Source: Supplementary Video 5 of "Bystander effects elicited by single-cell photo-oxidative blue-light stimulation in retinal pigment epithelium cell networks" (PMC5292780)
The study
The authors grow ARPE-19 cells (immortalized human retinal pigment epithelium) as connected monolayers, stimulate one cell with a focused blue laser spot to cause photo-oxidative stress, and use live imaging of dyes to follow that cell and the cells around it, with and without gap junction blockers.

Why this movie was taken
It is part of the reactive oxygen species imaging. From the text and file order it is the H2DCFDA recording without gap junction blocker; the movie has no caption, and video numbers are cited inconsistently elsewhere in the paper. H2DCFDA (green) fluoresces when oxidized and is used here to report hydrogen peroxide. The asterisk marks the stimulated cell. Stimulation: 488 nm, 20 ms pulses at 1 Hz, 10% laser power, spot 0.32 µm wide, aimed at the mitochondrial network. Single panel, spinning disk confocal, ×60 lens. The paper gives a recording period of 600 s; the frame interval, stimulus onset in the movie and scale are not given.

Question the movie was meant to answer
Does the hydrogen peroxide signal change in the stimulated cell and in the cells around it, and if so when and where?

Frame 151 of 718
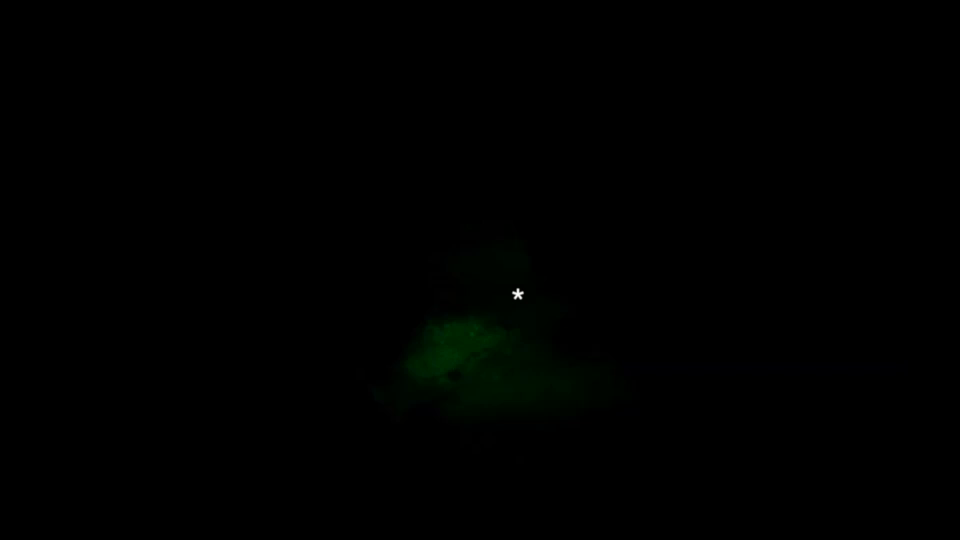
ARPE-19 cells, derived from human retinal pigment epithelium, form a sheet whose cytoplasms can exchange small molecules through gap junctions. Their mitochondria normally leak some superoxide, which dismutases convert to hydrogen peroxide, and peroxiredoxins, glutathione peroxidases and catalase keep it low. Blue light absorbed by mitochondrial flavins and other chromophores probably raises this output. Esterases trap H2DCFDA inside cells, where oxidation makes fluorescent DCF. That step is essentially irreversible, so DCF is a running total; it also needs a catalyst such as a peroxidase, iron or cytochrome c, so it is not pure peroxide [PMC10377120].

Oxidation is already under way at frame 151. No DCF was detectable for about the first minute, though the display may hide a low baseline. A smooth oval under the asterisk then lit up at frame 95, peaked within about 10 seconds and has now lost some three quarters of its signal. As it faded, a granular region beside it filled with DCF, followed by fainter signal in a cell below and one just above the asterisk. The fast start under the asterisk suggests the laser had begun. The granular region could be the stimulated cell's cytoplasm, with the oval as its nucleus, or an adjoining cell. It gains more DCF than the oval loses, so dye transfer alone cannot explain it. A small round body at its edge excludes dye.

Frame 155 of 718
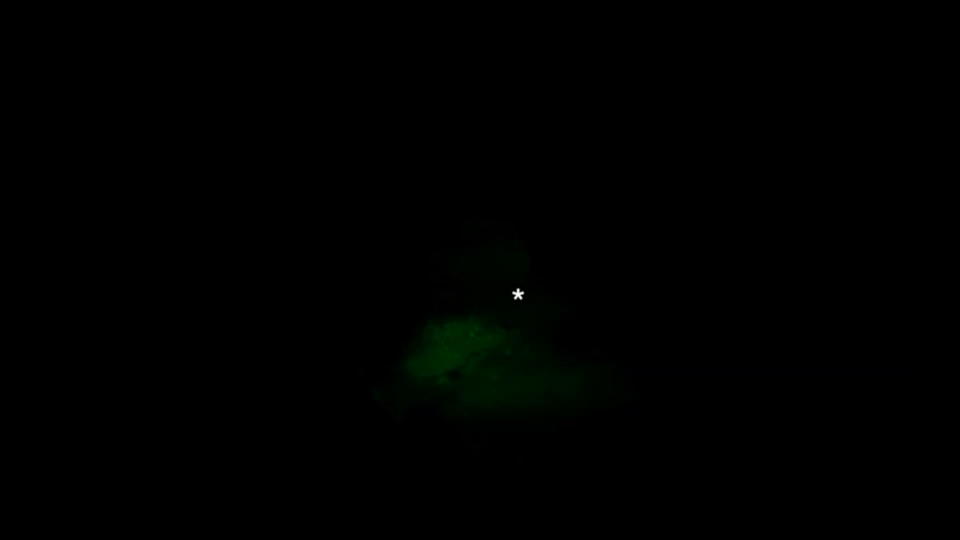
The cells change little over these four frames, just under three seconds. The granular region holds its DCF level, and the lower cell's diffuse signal may be edging up by about a tenth, too little to separate from compression flicker. The area under the asterisk stays nearly dark, which no longer means that it held little probe or that the laser had not acted: it lit first and has since lost most of its DCF. A running total can fall only if dye leaves, bleaches or moves out of focus, so leakage or bleaching in that area is likely.

The sharp step between the granular and diffuse regions also persists. If it is a cell border, DCF, small enough in principle to pass some gap junctions, is not visibly evening out on this timescale. A difference in thickness or organelle content within one cell could look the same. The dye-excluding body is unchanged.

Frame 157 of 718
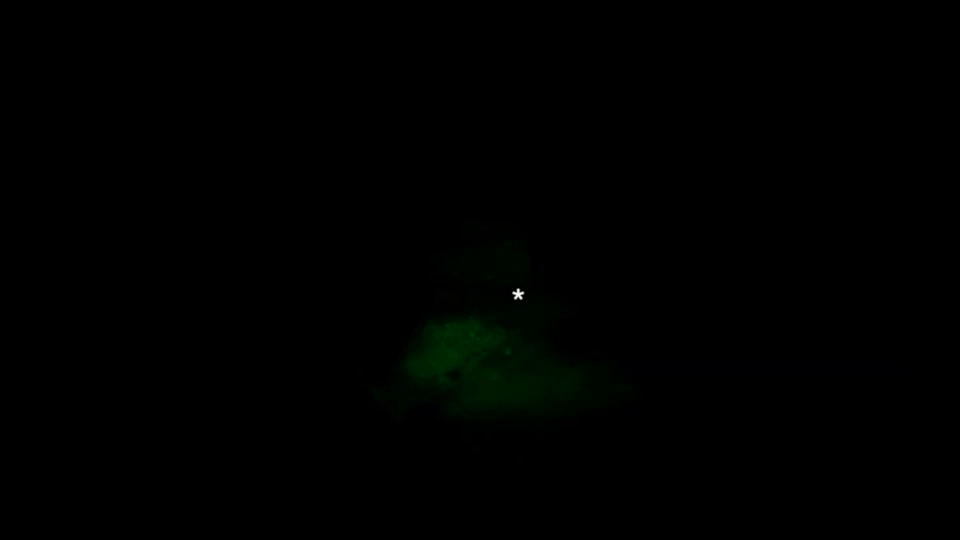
The lower cell is starting to accumulate oxidized probe: its DCF rises by about a fifth over these two frames, little more than a second, while the granular region stays level. Because only one region brightens, a whole-picture flicker is unlikely, although compression redraws fine detail in steps and the new patchiness should not be read as local structure. Peroxide or another oxidant formed in the lower cell would explain the gain; dye arriving from the granular region is less likely because that region does not dim. The area under the asterisk remains nearly dark.

One small punctum near the border between the two regions also brightens while staying in place. It could be a lysosome or another vesicle. Released lysosomal iron can promote probe oxidation, so this brightening would not by itself show more hydrogen peroxide.

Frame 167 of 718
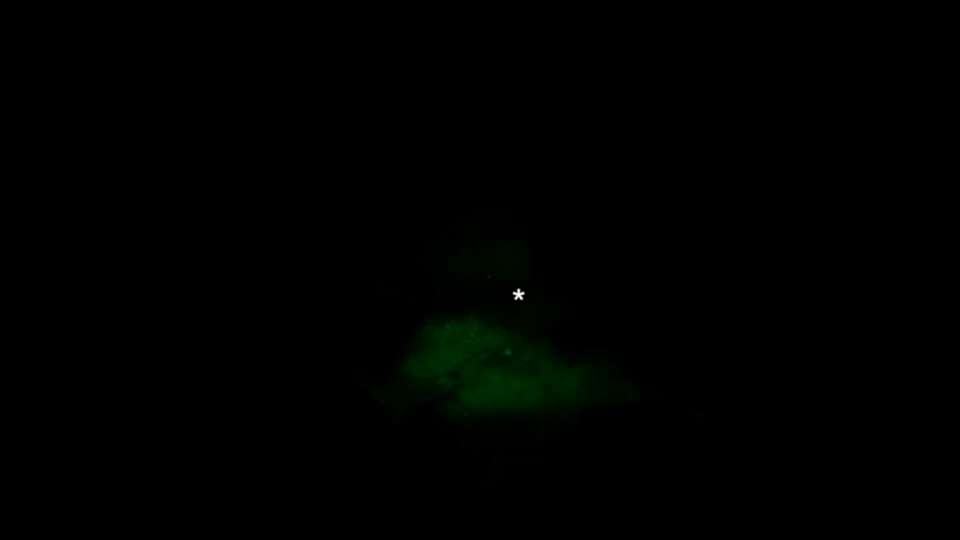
The lower cell is now oxidizing probe quickly: over these ten frames, about 7 seconds, its DCF rises by roughly three quarters and reaches the level of the granular region, which has almost stopped gaining. The cell above the asterisk also rises by about half, from a much lower level, while the area under the asterisk goes on losing its last signal. Oxidation is thus growing on both sides of the place that lit first. An oxidant or an upstream signal passed between cells, or diffusing outside them, would explain this. DCF passing from the granular region is less likely, because that region does not dim.

The dye-excluding body roughly doubles in signal while the granular region around it hardly changes, so dye is probably entering it or forming there. It brightens along with the lower cell and could be a rounded projection of that cell pressing into the granular region. A small focus shift could add to its lost contrast. The punctum near the border is clearly brighter and fixed in place, so it is probably a real vesicle.

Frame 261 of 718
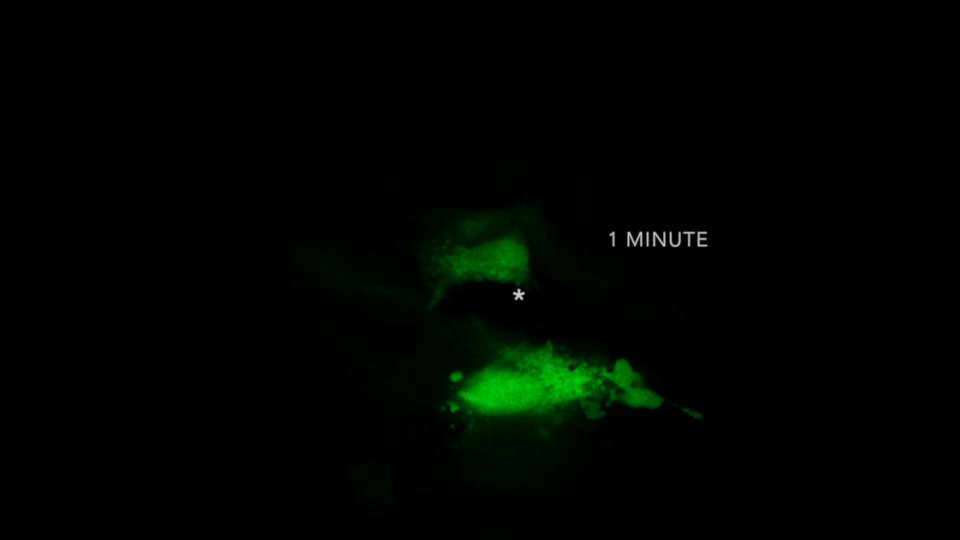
Oxidant load has risen sharply in two cells, while the regions that lit first have nearly lost their dye. Over about a minute, the lower cell's DCF rises more than fourfold, and the cell just above the asterisk goes from barely detectable to clearly labelled. Cells farther out rise only faintly, so oxidation has not spread evenly. Gap junction signalling, diffusion outside cells and unequal loading remain possible. The area under the asterisk is now fully dark and the granular region has lost about three quarters of its DCF. It fades in place while its neighbours stay sharp, so dye leakage or bleaching is more likely than defocus.

The lower cell's smooth oval is probably its nucleus, where DCF can accumulate, with granular, organelle-rich cytoplasm beside it. At its tapered end, rounded dye-filled lobes appear and enlarge several-fold, even judged against their own brightness. This suggests swelling blebs, which would fit oxidative damage to the cytoskeleton. The body that excluded dye is now a bright round body in the same place. Its signal climbed with the lower cell's while the granular region faded, so it probably belongs to, or is connected with, the lower cell.

The movie's clock reads 1 minute, near the end of that minute.

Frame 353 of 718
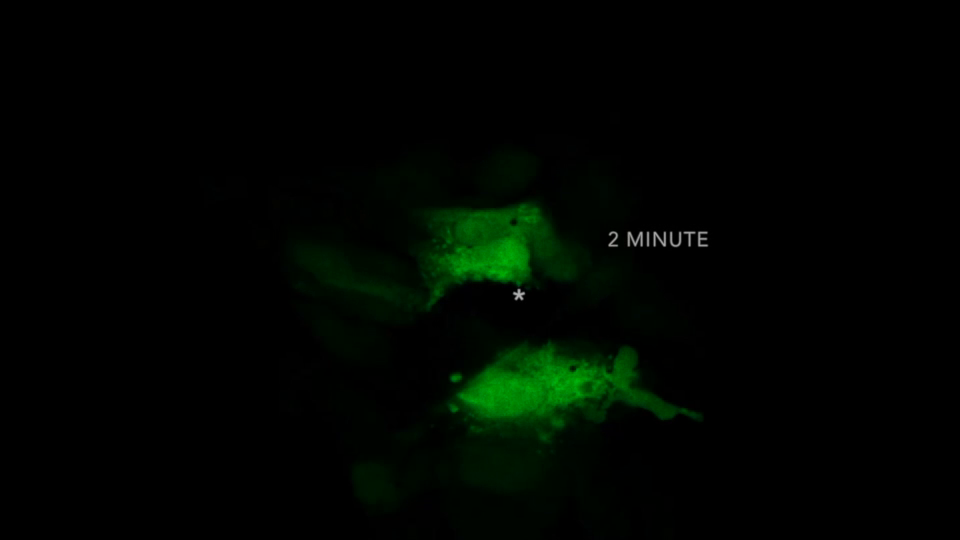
Oxidation is now registering in more cells, to very different degrees, over roughly one minute by the movie's clock. The cell above the asterisk gains about half again as much DCF. Behind it, signal around a smooth oval, probably another nucleus, triples, so this may be a second cell. An elongated cell to one side and several faint ovals, probably nuclei, have also emerged. Peroxide or an upstream signal crossing gap junctions would fit. Imaging light slowly oxidizing probe in every cell would not by itself put the earliest cells next to the asterisk, though unequal loading could.

The lower cell has peaked and lost about a fifth of its DCF. Since DCF formation is essentially irreversible, this suggests leakage, bleaching, spreading or defocus rather than recovery. Its rounded lobes now join into a continuous tapering process, so the blebs may have fused or flattened.

The gap by the asterisk has darkened further as the last haze of the granular region fades, completing the loss of dye from the area that lit first.

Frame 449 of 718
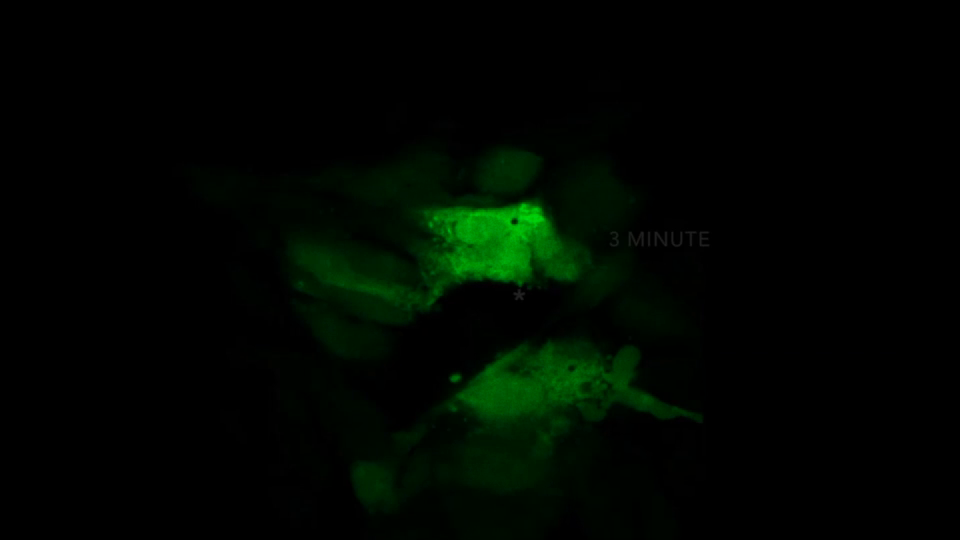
Oxidized probe is still accumulating around the dark gap, but the cells are now out of step. Over about a minute by the movie's clock, the cell behind the one bordering the asterisk has gained DCF until the two match. The first cell has not dimmed, so new oxidation in the second is more likely than simple dye transfer. The elongated cells to the side, several outer nuclei and the cells beyond the lower cell have also brightened, more weakly. A peroxide or calcium signal relayed through gap junctions could produce this order, as could unequal loading with slow photo-oxidation.

The lower cell has lost about a third of its DCF while keeping its shape and sharp dye-excluding spot, so defocus is now a weaker explanation. Its reduced probe may be nearly spent, leaving bleaching or leakage to win; dimming does not show peroxide clearance.

The rising neighbours now outline the gap as a large void. It contains the places that lit first, the oval under the asterisk and the granular region, so it marks where the earliest responder, probably the stimulated cell, lost its dye.

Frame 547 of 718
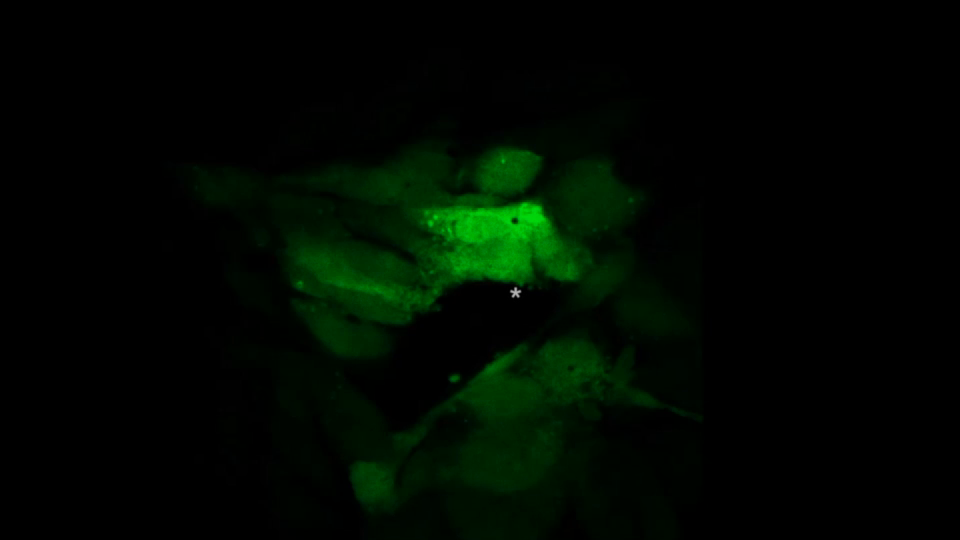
Oxidation is now building mainly in the outer cells, while the earlier responders have plateaued or lost signal. In about a minute by the movie's clock, DCF has roughly doubled in the rounded cell or nucleus beyond the bright pair, and it has risen in the elongated cells beside the gap and in formerly faint cells farther out. In the bright pair, the cell behind gains only about a tenth and the one bordering the asterisk holds steady. This staggered order fits an oxidant or calcium signal relayed through gap junctions, or peroxide diffusing outside cells. Slow photo-oxidation of unequally loaded probe is not excluded.

The lower cell has faded by a further two fifths, in nucleus, cytoplasm and lobed process alike. Since its neighbours brighten under the same imaging, bleaching alone would require its reduced probe to be nearly spent; membrane leakage is an alternative. A strip along the gap keeps its DCF as that cell fades, so it probably belongs to a separate thin cell or process rather than to the lower cell's margin.

The gap stays dark, with no sign of dye refilling it.

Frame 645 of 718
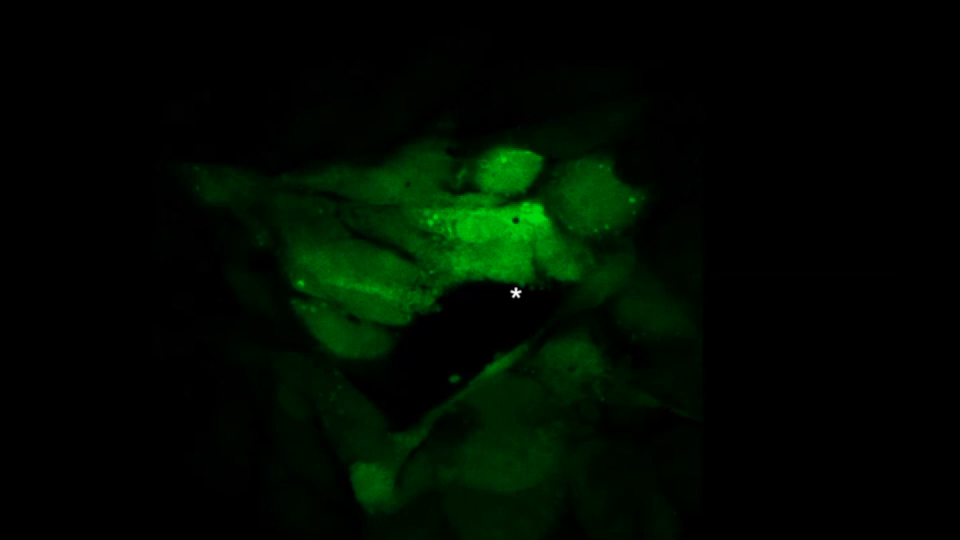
Oxidation continues to build in the outer cells as the early responders level off or lose dye, so the tissue is becoming more even. DCF has risen in the rounded cell beyond the bright pair, in the large round cell or nucleus beside it, where peripheral puncta may be lysosomes, and in the elongated outer cells. Some cells bordering the gap remain dimmer than these, so oxidation does not simply scale with distance. Selective gap junction coupling could explain this, as could differences in antioxidant capacity, probe loading or slow photo-oxidation.

The bright pair is level or slightly dimmer. The lower cell has faded further, its process almost lost. Bleaching is possible if its reduced probe is spent, but DCF leakage is plausible too; other cell types can export it through anion transporters, so fading need not mean a ruptured membrane.

The gap stays dark and its edges barely move, with no visible dye refilling or neighbours closing it.

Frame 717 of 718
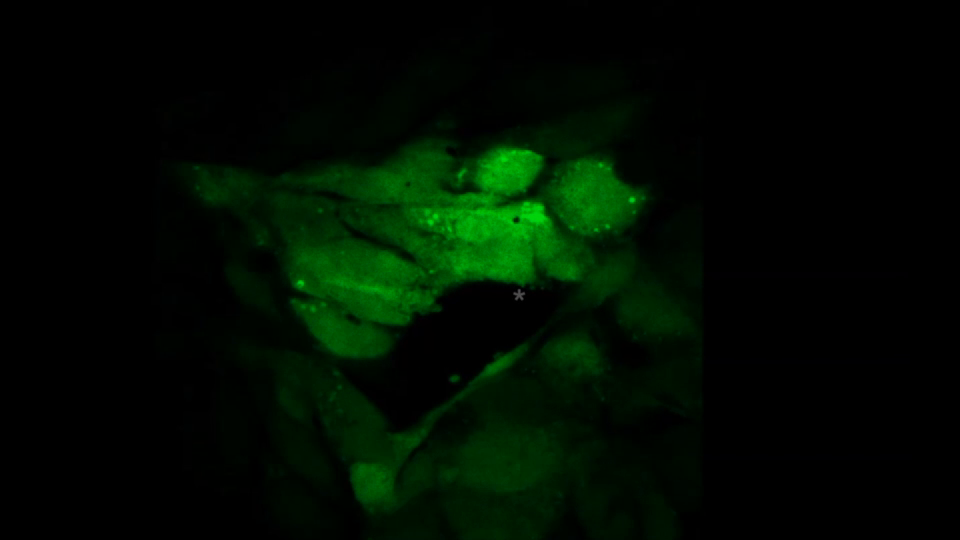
The outer cells keep accumulating oxidized probe to the end, while the early responders no longer gain. The clearest rise is in the large round cell or nucleus beside the bright pair, where DCF increases throughout by about two fifths and the puncta around its rim stand out more. Those puncta could be lysosomes or other vesicles, though slightly sharper focus would also reveal them. The elongated cells beside the gap gain modestly, and the bright pair is level or slightly dimmer. The lower cell loses another third of its faint signal, with no sign of recovery.

The gap remains dark and its margins hold, so neighbours neither visibly refill it with dye nor migrate in.

Overall, DCF rose first under the asterisk and faded there within about a minute, then rose in cell after cell around it, broadly later with distance. A gap-junction relay fits, as does an oxidant diffusing outside cells. Uniform photo-oxidation by imaging light does not easily explain why the asterisked area comes first, though it may add to the slow outer rise. Recordings with gap junction blocker and without the focused stimulus would help separate these.

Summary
Coupled ARPE-19 cells keep peroxide low with peroxiredoxins and catalase. Light stress probably raises mitochondrial output, and trapped H2DCFDA keeps a running record of oxidation. The movie's labels run at 90 frames per minute, which puts minute zero at about frame 92. For the minute before that no DCF is detectable. An oval under the asterisk then lights up within seconds (frame 95), peaks at about 12 seconds (109) and fades. A granular region beside it, probably the same cell's cytoplasm or an adjoining cell, rises next (half its peak by about 27 seconds, 133) and is nearly empty by 2 minutes. The lower neighbour reaches half its peak at about 1.1 minutes (193) and the cell above the asterisk at 1.7 (243). The cell behind it follows at 2.9 (355), and outer cells at roughly 4–6 minutes (480–600), still rising at 6.9 (717). The lower cell peaks at 2 minutes and then loses almost 90% of its signal. Each cell rises in place with steady borders. The gap left where the signal began neither refills nor closes.

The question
Yes for oxidized probe. It rises and then falls in the asterisked area within the first minute, then rises in the cells around it over the following six. Later onset goes with greater distance from the asterisk (rank correlation about 0.7), though not strictly. Total DCF keeps growing, and the second region gains more than the first loses, so passage of already oxidized dye cannot account for the spread. The order makes uniform photo-oxidation by imaging light an unlikely sole cause. The display may hide a low baseline, and the stimulus onset is inferred from the sudden start. The movie does not show that the signal is peroxide itself, since DCF formation also depends on catalysts such as iron or cytochrome c [PMC10377120]. Nor does it show that the signal crosses gap junctions: diffusion outside cells and unequal loading remain possible. Matched blocker and no-stimulus recordings are needed.

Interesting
1. The area that lights first loses its dye, leaving a dark footprint that DCF-rich neighbours do not refill. Membrane rupture, with junctions closing around it, could explain this. The loss is clear; the cause is a guess, as is whether the footprint is one cell or two. Propidium iodide with a membrane marker, plus dye-transfer tests, would check it.

2. The lower neighbour brightens, puts out swelling lobes, peaks and fades while others brighten under the same imaging. Delayed membrane injury, bleaching after its reduced probe is spent, or export through anion transporters could explain the fading; in liver-derived cells, probenecid blocks loss of the related dye carboxy-DCF [PMC5374369]. I am confident of the fading, not the cause. Propidium iodide, transporter inhibitors and a genetically encoded peroxide sensor such as HyPer7 would separate these.

3. The small body that excluded dye at 151 becomes a bright round body in the same place by about 207 and persists to 717. It brightens in step with the lower cell while the granular region around it fades, then keeps its dye longer than the lower cell does. It may be a bleb or projection of that cell that pressed into its neighbour and later sealed off. I am confident that it is the same place, moderately sure of the link to the lower cell. Membrane dye with z-stacks would test this.

